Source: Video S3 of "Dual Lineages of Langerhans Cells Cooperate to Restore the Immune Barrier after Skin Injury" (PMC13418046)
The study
The authors make a 1-mm full-thickness punch wound on the dorsal ear skin of mice and use intravital multiphoton imaging in live, anaesthetised animals to follow Langerhans cells (LCs), the main immune cells of the epidermis, during repair.

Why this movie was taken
It follows LCs in and beside a wound 7 days post-wound induction (PWI). LCs are green (cytoplasmic EGFP; probably the Lang-EGFP; K14-H2B-mCherry reporter line, though the genotype is not stated for this movie and no red nuclei are labelled). Grey is second-harmonic signal (SHG) from dermal collagen; the authors identify the wound as the area without SHG. Single x-y panel; the dashed line is the initial wound boundary, with the low-SHG wound side on the left. White arrows mark cells picked out by the authors. No drug treatment is stated. The printed clock runs from 0 to 5 h; the methods give 4-min intervals for time-lapse imaging. Scale bar 50 µm.

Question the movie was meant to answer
What do individual LCs inside and outside the wound boundary do over several hours at this stage, and does their behaviour bear on LC density?

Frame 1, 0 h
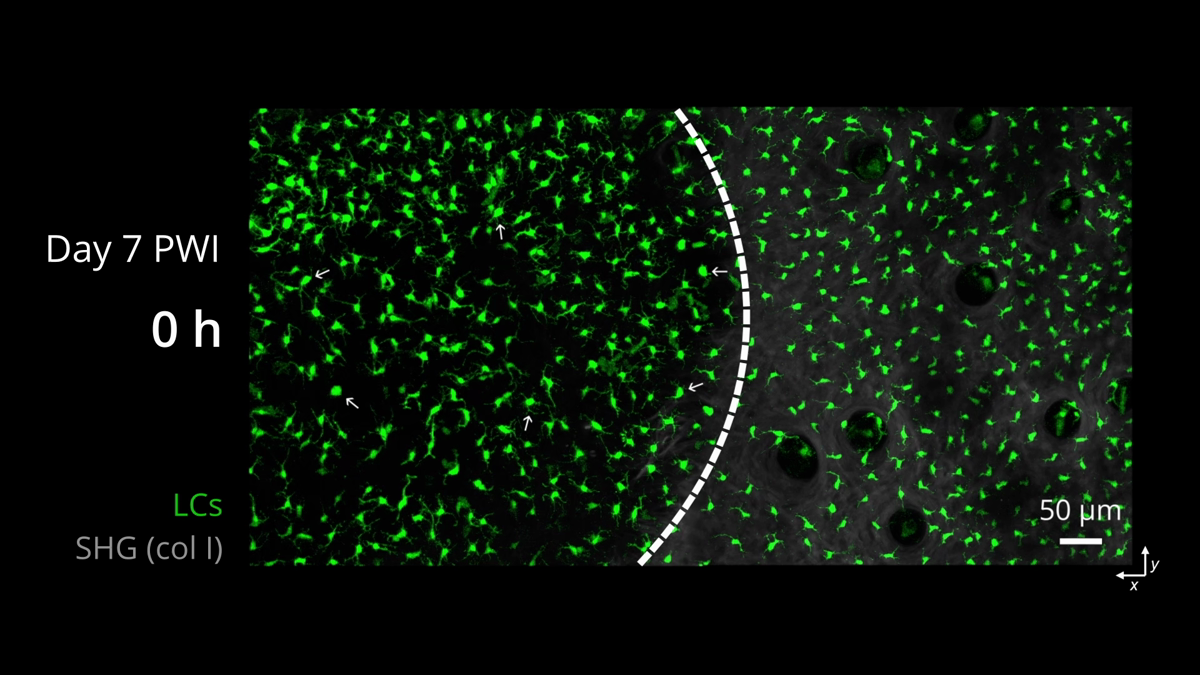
Langerhans cells form a regularly spaced network of resident immune cells among the keratinocytes of the epidermis, sampling their surroundings through dendrites. From other work, they are thought to persist by low-level local proliferation, and after complete loss can be replaced from circulating monocytes (PMC11588065). A full-thickness punch removes this network along with epidermis and dermis, so the repaired surface must be repopulated by migration, precursor recruitment, division or a mix of these. Following individual cells for 5 h can test which of these contributes to density now.

At day 7, Langerhans cells already occupy the wound throughout the field, at about the same density as outside (roughly 1,000 cells per mm² on each side), while the dermis beneath still lacks the organised fibrillar collagen that gives SHG outside. Beyond the boundary, small, short-dendrited cells sit among hair follicles, which interrupt the collagen as dark round gaps. Inside, apart from a faintly ringed gap near the upper boundary, no such openings are evident, and the cells have bodies about 1.4 times larger in area, with longer, branching dendrites. All six arrowed cells lie inside. Two, one deep in a sparser region and one just inside the upper boundary, are compact and almost without dendrites, which could mean preparation for division, recent arrival or dying; a single frame cannot distinguish these.

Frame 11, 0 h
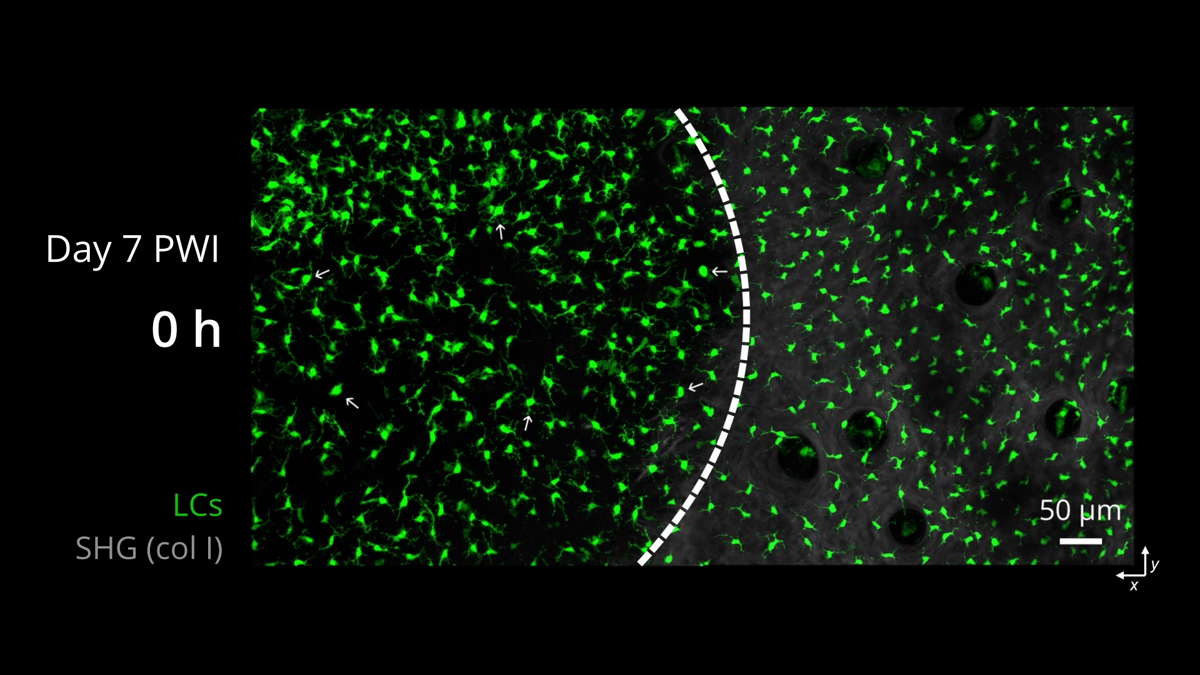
Langerhans cells on both sides of the boundary hold their positions over this first part of the recording, while the clock still reads 0 h. Cell bodies can be matched almost one to one and none of the bright ones travels toward or away from the wound, so mass migration is not setting density on this time scale. Inside the wound, fine dendrites shift in shape around these fixed bodies, probably actin-driven probing between keratinocytes, although small focus changes could account for some of it.

The clearest change is in the compact arrowed cell deeper in the wound: its smooth, round outline becomes angular, with a short point on one side. It is still a single body of similar brightness, without fragments, which gives no support to death but does not exclude it. It may be putting out dendrites again or changing shape around a division; no daughters have separated. The other compact arrowed cell, just inside the upper boundary, stays a smooth oval.

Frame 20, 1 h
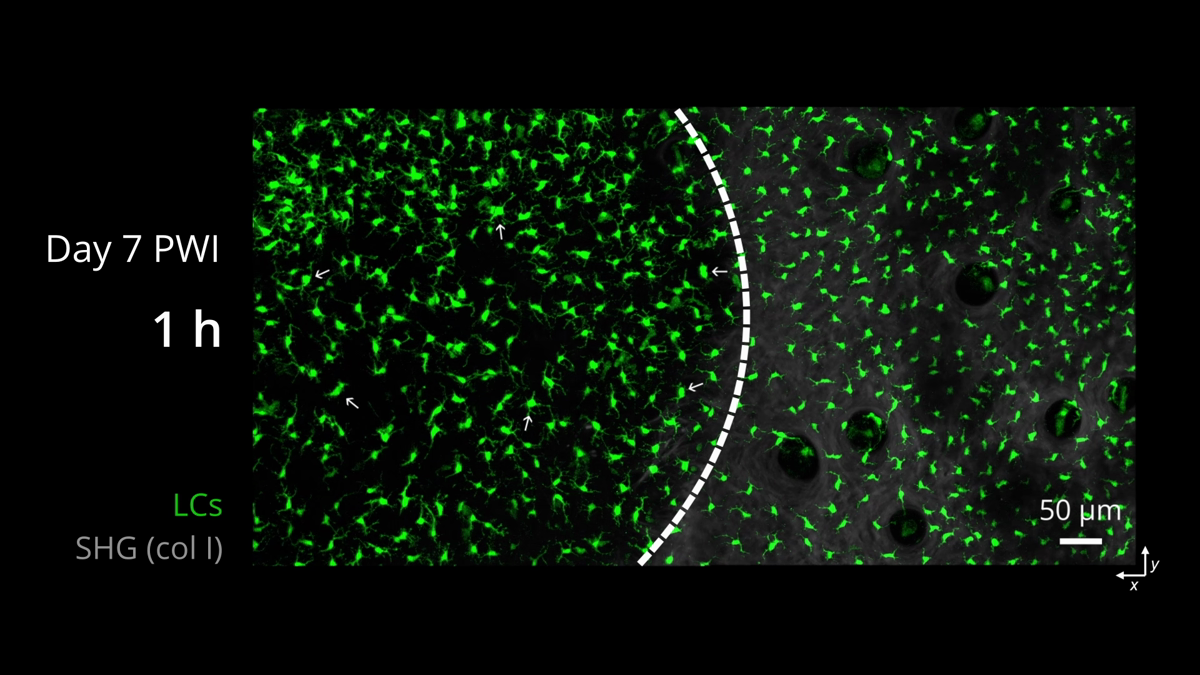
Two compact Langerhans cells inside the wound are lengthening while their neighbours stay settled, which fits division in place but does not yet show it. The deeper arrowed cell stretches gradually, over roughly half an hour, from an angular body into an oblique, elongated one. The arrowed cell just inside the upper boundary also goes from a compact oval to a longer, less regular shape.

If these cells are dividing, the spindle would be pushing the chromosomes apart before an actomyosin ring pinches the cell in two. Without a nuclear label, and with no clear cleavage gap or separate daughters, renewed dendrite outgrowth or a crawling shape remains possible. Both cells stay bright and whole, which further weakens the case for death.

The other arrowed cells keep their bodies and dendrites, and the network beyond the boundary is essentially unchanged. No stream of cells crosses the boundary, so density has not measurably changed by either route.

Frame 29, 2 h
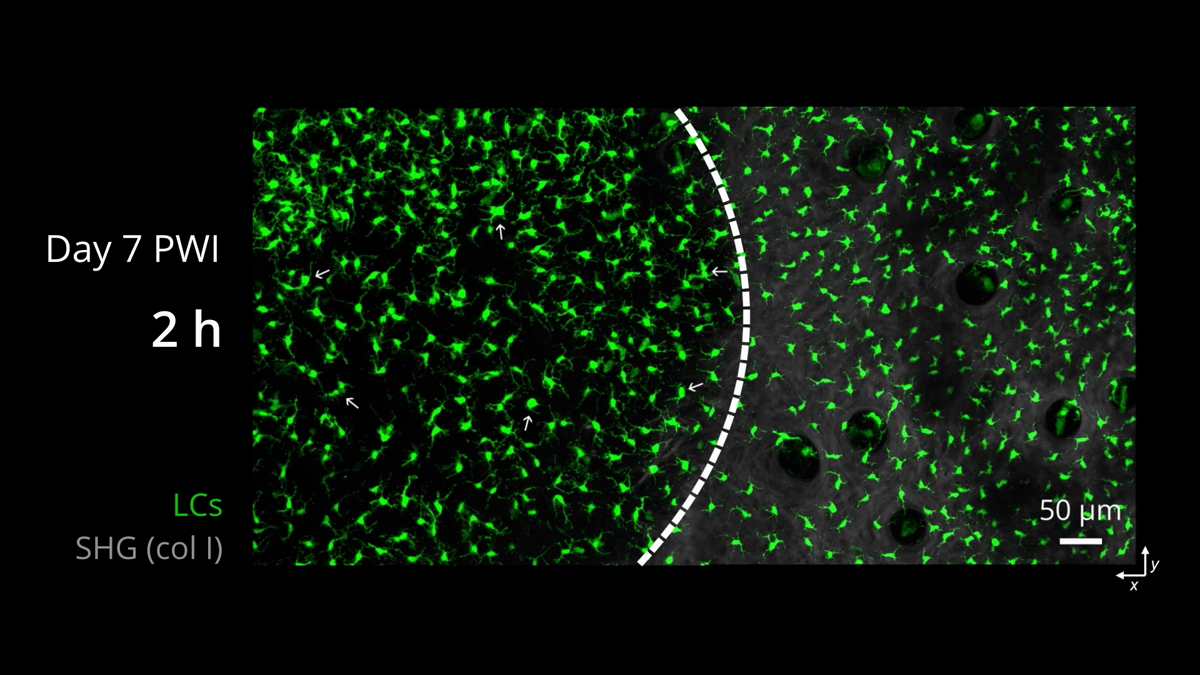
The deeper arrowed Langerhans cell now divides where it sits. Its elongated body thins in the middle and resolves, before the clock reaches 2 h, into two separate bright bodies about 11 µm apart, joined only by a dimmer bridge. Each puts out its own fine dendrites. This is what cytokinesis followed by re-adhesion among the keratinocytes should look like, and simple dendrite regrowth by one cell would not make two bodies. The arrowed cell just inside the upper boundary follows a little later: it narrows at the waist and becomes two touching lobes with dendrites, not yet apart.

A third arrowed cell, in the sparser region between the deeper and lower-boundary arrowed cells, rounds up. Its branched body swells into a bright, compact one as dendrites are drawn in, mostly in the later part of this interval. Rounding of this kind fits entry into mitosis, when a cell loosens its adhesions and stiffens its actin cortex, although this cell alone could still be withdrawing its dendrites temporarily.

These cells are at different stages at the same moment, which suggests local, individual timing. The surrounding network, on both sides of the boundary, stays in place.

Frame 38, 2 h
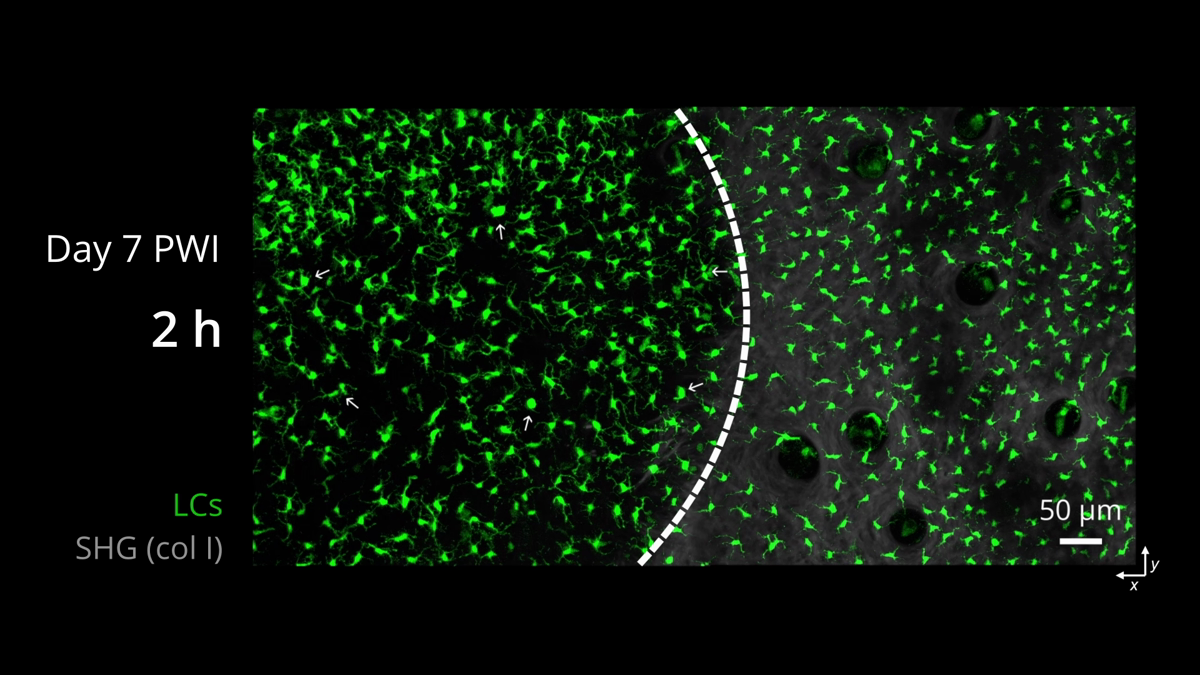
The arrowed Langerhans cell just inside the upper boundary now becomes two. A dark cleft opens between its lobes and each body radiates its own dendrites, so two of the arrowed cells have produced paired daughters. The deeper pair meanwhile stays as two dendrite-bearing bodies side by side. Each division adds a neighbour in place, so density has risen locally, though by far too little to register across the wound.

The rounded cell in the sparser part of the wound completes its rounding. Its last short points disappear and it becomes a smooth, bright sphere, then looks slightly oval at the end. Sustained sphericity fits a stiff, contractile actin cortex around a spindle, and the late oval could be the start of anaphase elongation, but there is no furrow or second body yet.

The arrowed cell in the crowded upper part of the wound begins similar withdrawal: its long dendrite shortens and vanishes, leaving a thick, compact mass. This one is harder to read, because a smaller body that lay against it at the start has merged with it in the image and the mass is about one and a half times as large as the other rounded cells. It may be one large cell or two overlapping ones. No arrowed cell fragments or moves away.

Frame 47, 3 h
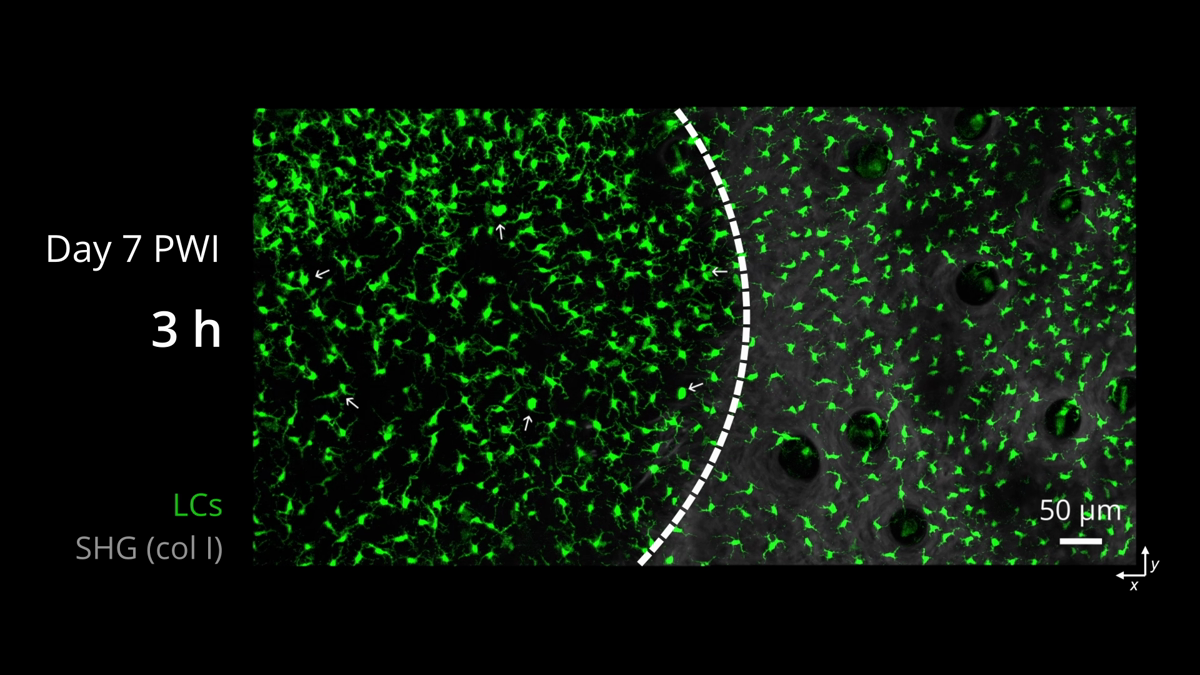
A fifth arrowed Langerhans cell, just inside the lower part of the wound boundary, now draws in its remaining process, swells and gathers into a bright, smooth oval. It is probably entering the same sequence as the cells that have already divided. Cells near the wound edge and deeper ones thus take part, each on its own schedule.

The earlier sphere in the sparser region stays compact and becomes clearly oval. A pole-to-pole stretch fits anaphase, but no waist or second body has appeared, so cytokinesis is not shown in this cell. The mass in the crowded upper region remains thick and compact, with an uneven outline. That these three stay compact and bright makes brief dendrite probing or fragmentation less likely explanations.

The two pairs formed earlier persist and bear dendrites. The deeper pair has spread to about 15–17 µm between bodies, still linked by a thin process, and the upper-boundary pair remains close together. Daughters are settling as neighbours instead of re-fusing or dying. The rest of the network stays put on both sides of the boundary, so these gains are local.

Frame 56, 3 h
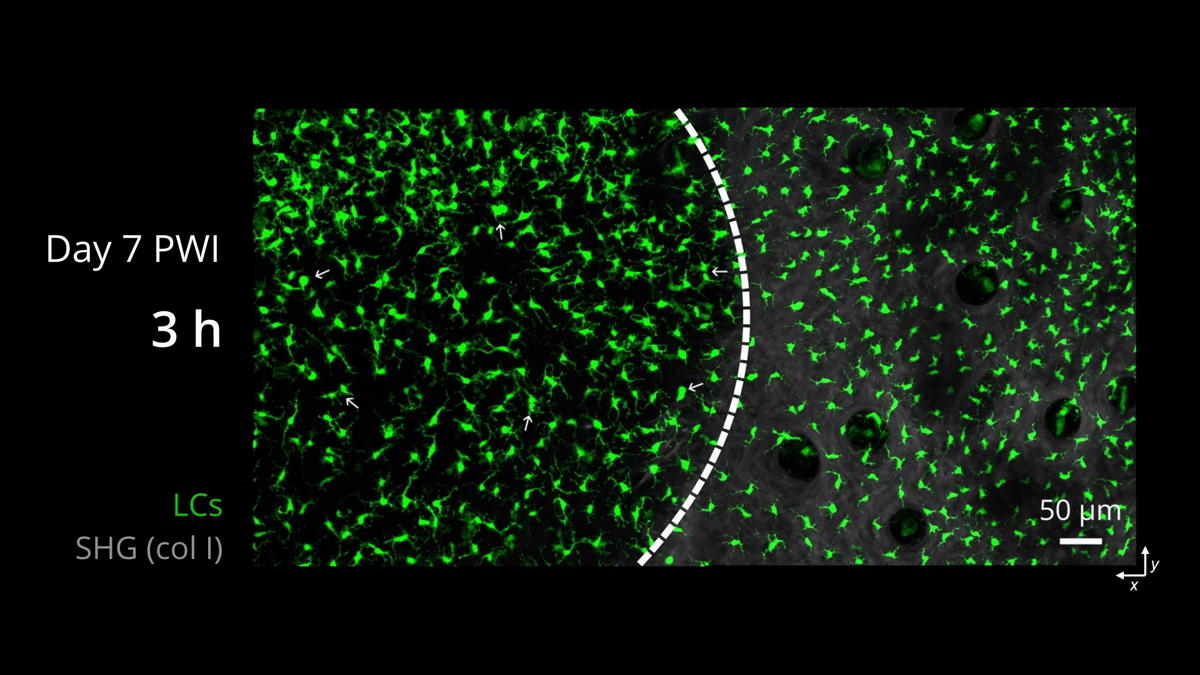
The arrowed Langerhans cell in the sparser region now enters cleavage. After about 2 h of compaction its oval lengthens, notches appear in its side, and by the end of the interval it is a narrow double body with fine points at both ends. This fits an actomyosin ring cutting between separating chromosome sets, with dendrites starting to regrow before the daughters part. The two halves are still joined.

The sixth arrowed cell, deepest in the wound and just below the crowded zone, gathers its angular body into a smooth sphere, probably rounding for mitosis. Every arrowed cell has thus been compact at some stage of the recording. The lower-boundary cell lengthens from an oval into a slanted, elongated body, as expected if it has passed into anaphase.

The two bodies of the upper-boundary pair begin to draw apart. The mass in the crowded region widens and becomes notched; the notch could be a furrow, but the earlier overlap with a second body leaves a boundary between two cells possible. Surrounding cells largely keep their places, so any gain in density is local.

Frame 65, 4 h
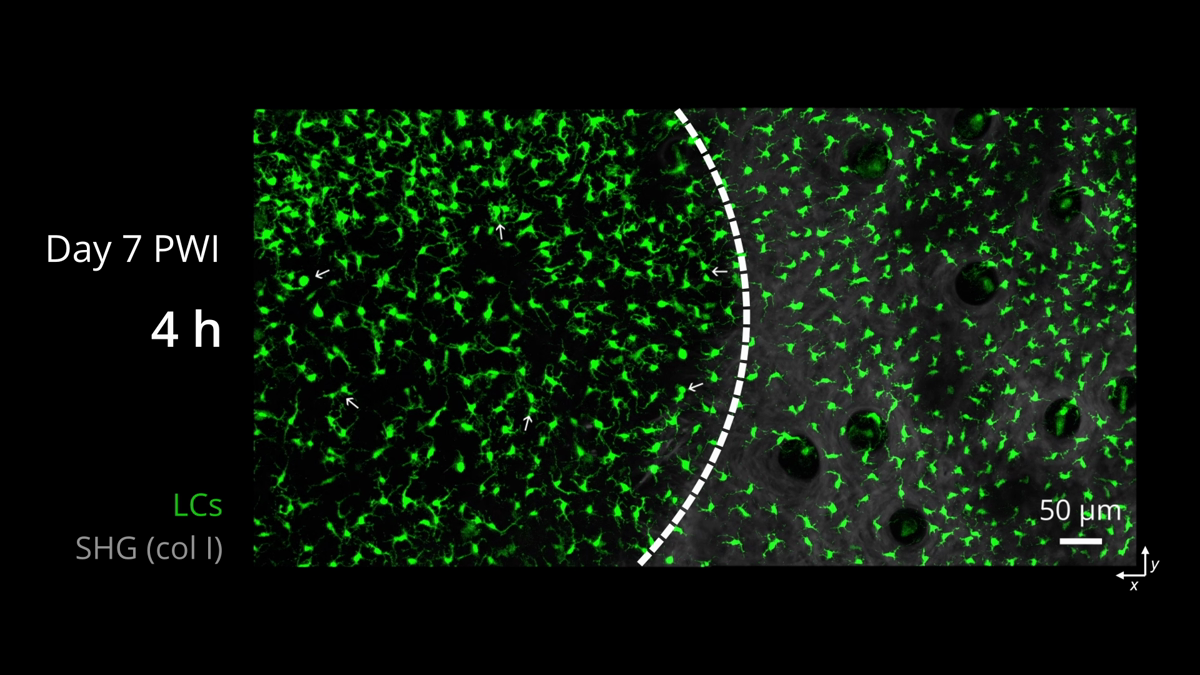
Two arrowed pairs now give the clearest evidence for division in place. The Langerhans cell in the sparser region, followed from a branched cell through a smooth sphere and a notched double body, separates into two dendrite-bearing daughters about 18 µm apart by the end of the interval. The upper-boundary pair also parts, leaving a dark gap between two bodies about 14 µm apart. In both, daughters move off by about one cell body and re-adhere among the keratinocytes, which would help restore spacing after a division.

The lower-boundary cell bends into an S shape and sprouts fine points at its ends, probably late in division, but its halves are still joined. The mass in the crowded upper wound opens into two thick lobes with a cleft and many fine dendrites; it resembles a division, although two cells overlapping from the start could look the same. The deepest arrowed cell stays spherical.

An unarrowed cell just inside the boundary, above the lower-boundary cell, swells and gathers into a bright, smooth oval, so rounding is not confined to the cells the authors marked. Outside, the spaced network shows no comparable rounding. The gain in cells is local, cell by cell, and not by influx.

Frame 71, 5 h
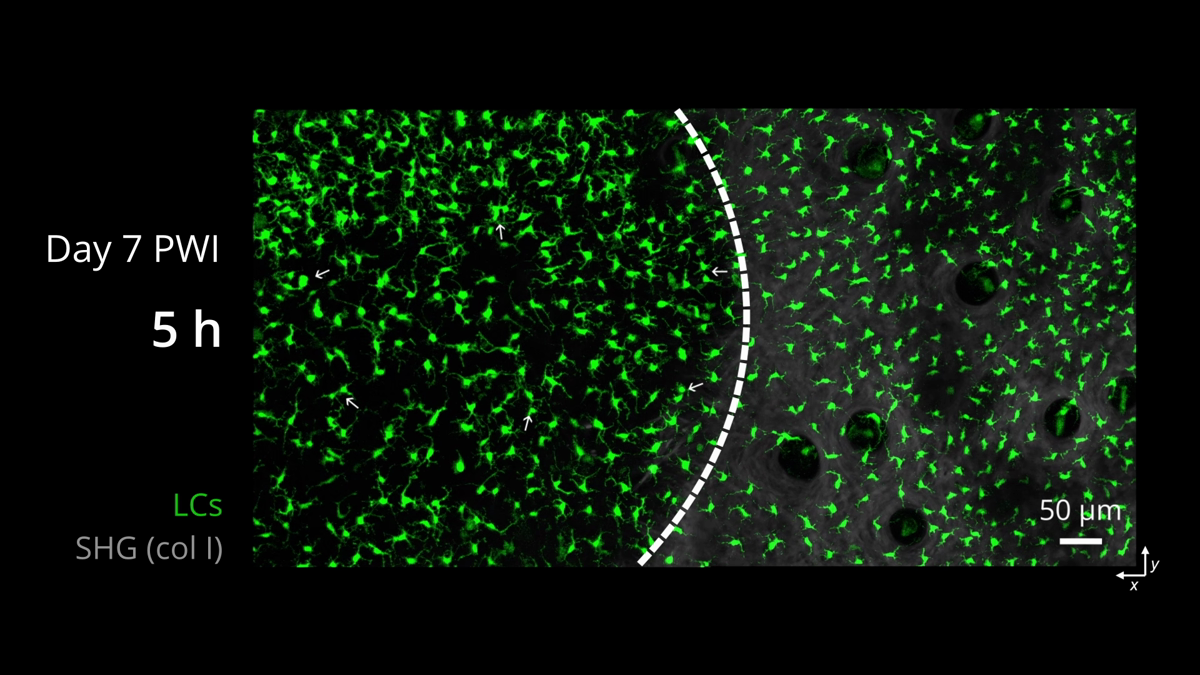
The lower-boundary Langerhans cell now resolves into two bodies, about 12 µm apart and joined by a thin neck, each with fine dendrites, so it is finishing cytokinesis at the wound edge. The deepest arrowed cell leaves its long-held spherical state: it lengthens and becomes indented, as expected if the spindle extends and the cortex starts to constrict, but it is still one body when the recording ends.

The pairs made earlier stay as separate or thinly linked neighbours, about 15–19 µm apart, with regrown dendrites. Division has a successor too: an unarrowed cell in the sparser region draws in its processes and rounds up, and the unarrowed oval near the boundary lengthens.

Outside the wound, no cell rounds or splits in the same way. Wound cells do shift more than those outside over the 5 h, typically 4–5 µm against about 1.5 µm, but no tracked cell crosses the boundary. The movie therefore supports asynchronous local proliferation as a source of wound density. A few faint, dendrite-poor bodies inside shift or fade, probably at another depth, so precursor movement is not excluded.

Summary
Langerhans cells form the epidermal immune network, and a punch wound removes it locally. By day 7 they already occupy the wound at about the density found outside, although organised dermal collagen has not returned beneath them. Against a largely settled network, the six arrowed cells, all inside the wound, go one after another through rounding, lengthening, cleavage and dendrite regrowth. The deeper cell, round at 0 h, is two bodies just before 2 h. The compact cell inside the upper boundary becomes two lobes around 2 h and two well-separated cells by 4 h. A branched cell in the sparser region is a sphere by 2 h, notched in 3 h and two dendrite-bearing daughters in 4 h. The lower-boundary cell rounds at 3 h and is two bodies joined by a thin neck at the end. The deepest rounds in 3 h and is only lengthening at 5 h. The crowded-region cell compacts in 2 h and shows two lobes from 4 h, but a second body lay against it from the start, so it is ambiguous. Daughters settle about 12–19 µm apart, adding neighbours without leaving the network.

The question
Largely yes for behaviour, partly for density. Inside the wound, most Langerhans cells stay within a few micrometres of their place and move dendrites, while scattered individuals divide. Three arrowed cells (deeper, upper-boundary, sparser-region) give resolved pairs, a fourth is finishing, and two unarrowed wound cells round up late. Outside, I found no rounding or splitting among about 240 followed cells, and no tracked cell crossed the boundary. At least four of roughly 275 wound cells splitting in 5 h is about 1.5%, a lower bound that would add several per cent a day if sustained and not offset by loss. Local proliferation is therefore a real contributor at this stage. The movie has no nuclear label, the total count cannot be separated from the slow brightening of the signal, and it cannot say how the first cells arrived.

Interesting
First, Langerhans cells inside the wound have bodies about 1.4 times larger than those outside and longer dendrites, and cells with dendrites at 0 h go on to round up and divide. Differentiated-looking cells thus seem to re-enter the cycle, perhaps under local keratinocyte signals. I am fairly sure of the shape difference and unsure of its cause; depth, brightness or epidermal thickness could contribute. Three-dimensional morphometry with Ki67 or EdU staining and origin tracing would test this.

Second, division continues although wound density already matches the adjacent skin. Density may not yet restrain division, or losses may balance it, or the wound may be heading for an overshoot. Confidence is low from one field. Scoring every division against neighbour distance, from day 7 until density settles, would test it.

Third, rounding is long and variable: the sparser-region cell stays compact for about 2 h before cleaving, whereas the deepest is a sphere for about 1 h before lengthening. Mitosis may be slowed in some cells, or early rounding may precede mitotic entry. Confidence is moderate for the timing and low for the cause. A Langerhans-cell nuclear reporter, imaged every 4 min, would distinguish these.

